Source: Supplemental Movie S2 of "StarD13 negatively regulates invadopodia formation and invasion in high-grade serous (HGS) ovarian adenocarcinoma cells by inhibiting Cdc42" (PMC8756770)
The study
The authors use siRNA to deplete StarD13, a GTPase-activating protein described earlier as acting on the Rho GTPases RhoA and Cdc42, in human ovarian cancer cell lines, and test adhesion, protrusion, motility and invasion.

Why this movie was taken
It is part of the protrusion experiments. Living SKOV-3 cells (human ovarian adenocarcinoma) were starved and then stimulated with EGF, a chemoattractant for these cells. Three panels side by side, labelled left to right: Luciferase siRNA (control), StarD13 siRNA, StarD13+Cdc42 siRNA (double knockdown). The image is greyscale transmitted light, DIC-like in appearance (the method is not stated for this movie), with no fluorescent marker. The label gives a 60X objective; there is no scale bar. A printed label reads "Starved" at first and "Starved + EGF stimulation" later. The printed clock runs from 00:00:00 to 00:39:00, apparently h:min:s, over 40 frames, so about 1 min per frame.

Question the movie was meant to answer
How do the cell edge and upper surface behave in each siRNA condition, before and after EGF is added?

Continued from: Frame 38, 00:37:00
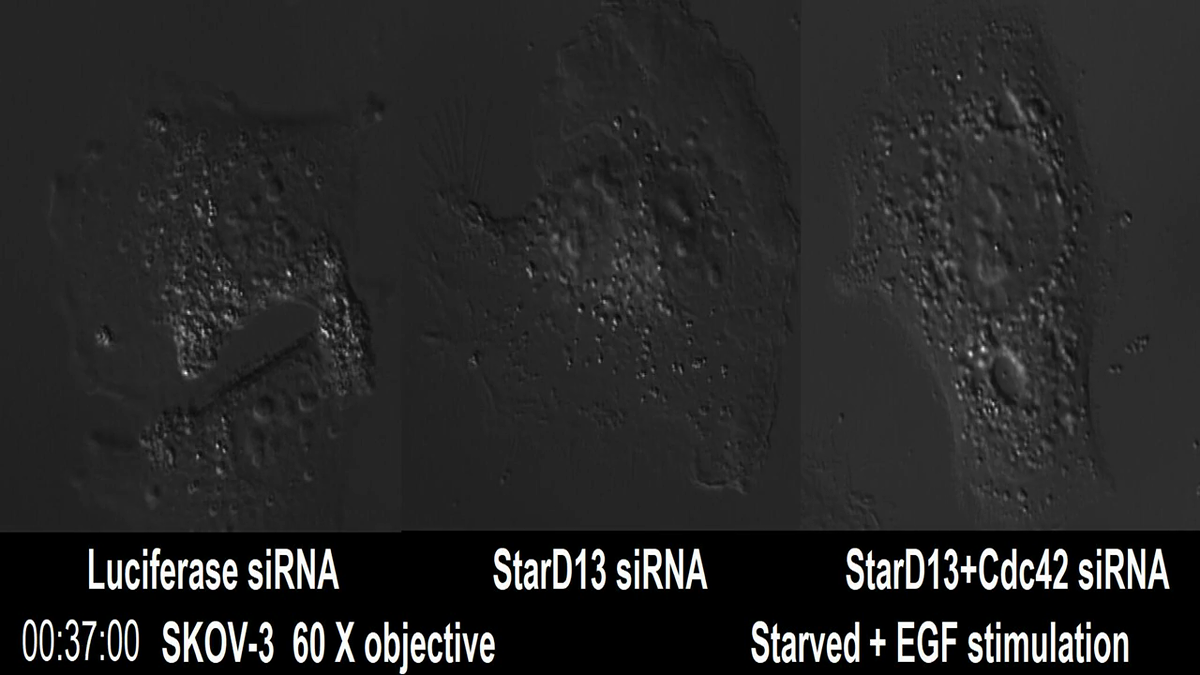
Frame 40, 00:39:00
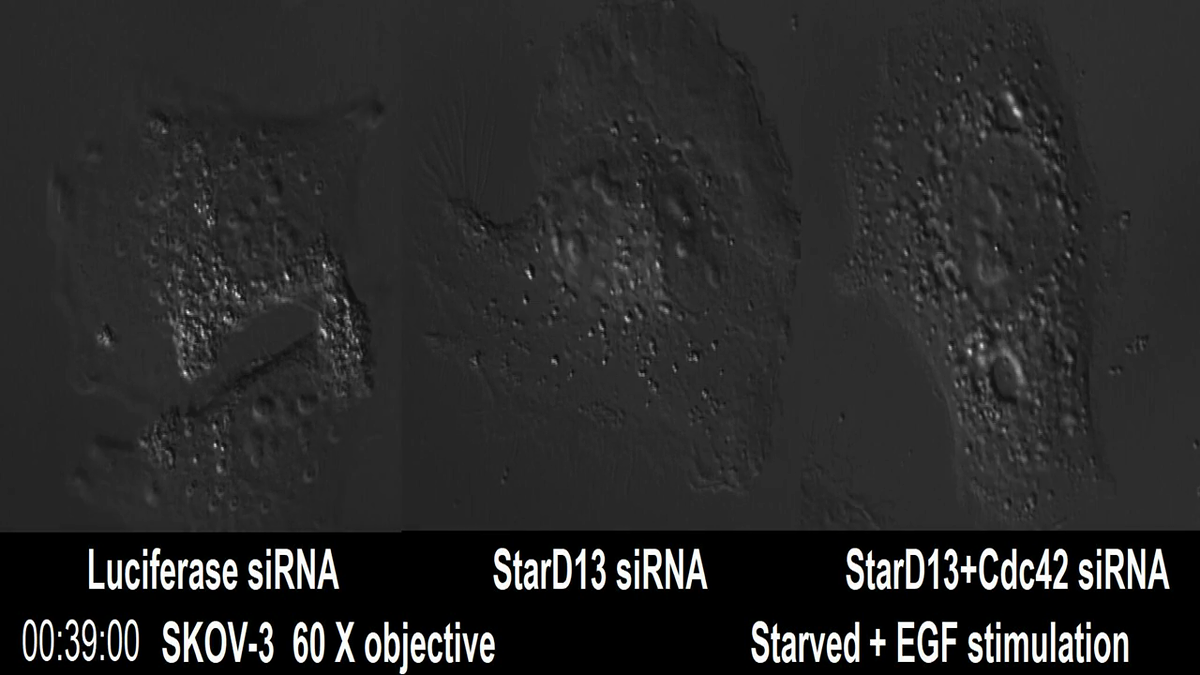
The StarD13-depleted cell ends the movie, thirty minutes after the EGF label appears, as a polarised cell with a folded, advanced lobe and a withdrawn rear. The upper rim and shoulder stay scalloped. The tip, shoulder and gap-facing flank of the lobe all lie further out than when EGF arrived, the lower margin lies about a tenth of the cell's length further in, and both nuclei have moved toward the lobe. Protrusive actin at the front and actomyosin contraction at the rear probably share this shift of the cell body. The crinkled outline at the lower end of the side edge is less complete, perhaps partly subsiding, although focus has moved toward the substrate, where the retraction fibres are sharp. The concave margin has also crept in further. More granules lie separately in the lower cytoplasm, probably through microtubule-based transport.

The control's outer lamella ends near its starting position with a fold at its upper end, while the gap has shrunk to roughly half to three-quarters of its earlier width. In the double-knockdown cell, the nucleus and main margins hold; only its thin side extension has shortened slightly.

Across the movie, sustained folding with front advance and rear withdrawal is clear only with StarD13 depleted alone. This fits Cdc42-dependent protrusion restrained by StarD13, but so few cells, prior folding and retraction during starvation, and shifting focus leave that tentative.

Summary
SKOV-3 cells shape their margins by balancing actin assembly against adhesion, membrane tension and contraction. In other cells, EGF drives Rac and Cdc42 to build branched actin, and StarD13, as a GAP, limits Cdc42 and RhoA; in A549 lung cancer cells its depletion raises active Cdc42 [PMC7487901].

While starved (00:00–00:08), the control and double-knockdown cells mostly moved organelles. The StarD13-depleted cell was already active: it withdrew one corner steadily from the first minute until about 00:05, leaving probable retraction fibres, and raised folds first on its shoulder (00:01–00:04), then at the tip of its lobe (00:07).

Around the EGF label (00:09), this cell polarised. Its lower margin withdrew by about a tenth of the cell's length between 00:07 and 00:15, leaving new retraction fibres. Folds spread along its rim, side edge and gap-facing flank and persisted to 00:39. The lobe's shoulder, which had been drawing in, and its flank, which had been still, began to advance slowly; the tip, which was already creeping out, continued until it met the panel border near 00:30. Both nuclei shifted toward the lobe. The control lamella ended near its starting position with weak folding, while the gap between the control cells narrowed late. The double-knockdown cell kept its main margins still and shortened only a thin side extension.

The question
The movie answers partly. Before EGF, only the StarD13-depleted cell clearly moved its edge. After EGF, only that cell combined sustained marginal ruffling (00:22, 00:28, 00:39), front advance and rear withdrawal. Upper-surface activity is likely there: a fold left the shoulder rim and moved steadily inward from about 00:12, and wrinkles crossed the sheet behind the rim (00:14–00:17), through changing focus. The control showed no confirmed lamella advance, and the double-knockdown cell no comparable ruffling. This fits StarD13 restraining a Cdc42-dependent response. One field per condition, activity before EGF, a rear withdrawal starting at or just before the label, drifting focus and the panel border clipping the active edge prevent a general conclusion, and knockdown cannot be seen here.

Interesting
1. The StarD13-depleted cell becomes front–back polarised within minutes of EGF: the lobe advances and holds fewer granules late, the rear retracts, and the nuclei move forward. EGF-treated gastric carcinoma cells also ruffle within 1–2 minutes and contract at the rear, leaving retraction fibres [PMC3459943]. I am sure of the movements, less of the cause, since the lobe's tip was creeping before EGF. Test with LifeAct, a Cdc42 FRET sensor and a mock medium addition.

2. The same cell withdrew a corner before EGF and its rear around EGF. Prolonged RhoA activity could raise contraction, yet StarD13-depleted A549 cells kept RhoA active at the tail and failed to detach it [PMC7487901]. Here release succeeded, so adhesion strength or cell type may matter. The withdrawals are clear; their link to StarD13 is a guess. Test with ROCK inhibition, paxillin imaging and retraction counts across many cells.

3. Two apparent nuclei flank this cell's central granules, and one moved about twice as far toward the lobe as the other. It may be binucleate, perhaps from failed cytokinesis, for which RhoA must be controlled, or two cells may overlap; a thin line crossing the lower cytoplasm (00:07–00:15) could be a second cell's edge. Low confidence in any StarD13 link. Test by counting nuclei with DNA and membrane stains in each condition, using siRNA-resistant StarD13 rescue, and filming divisions.

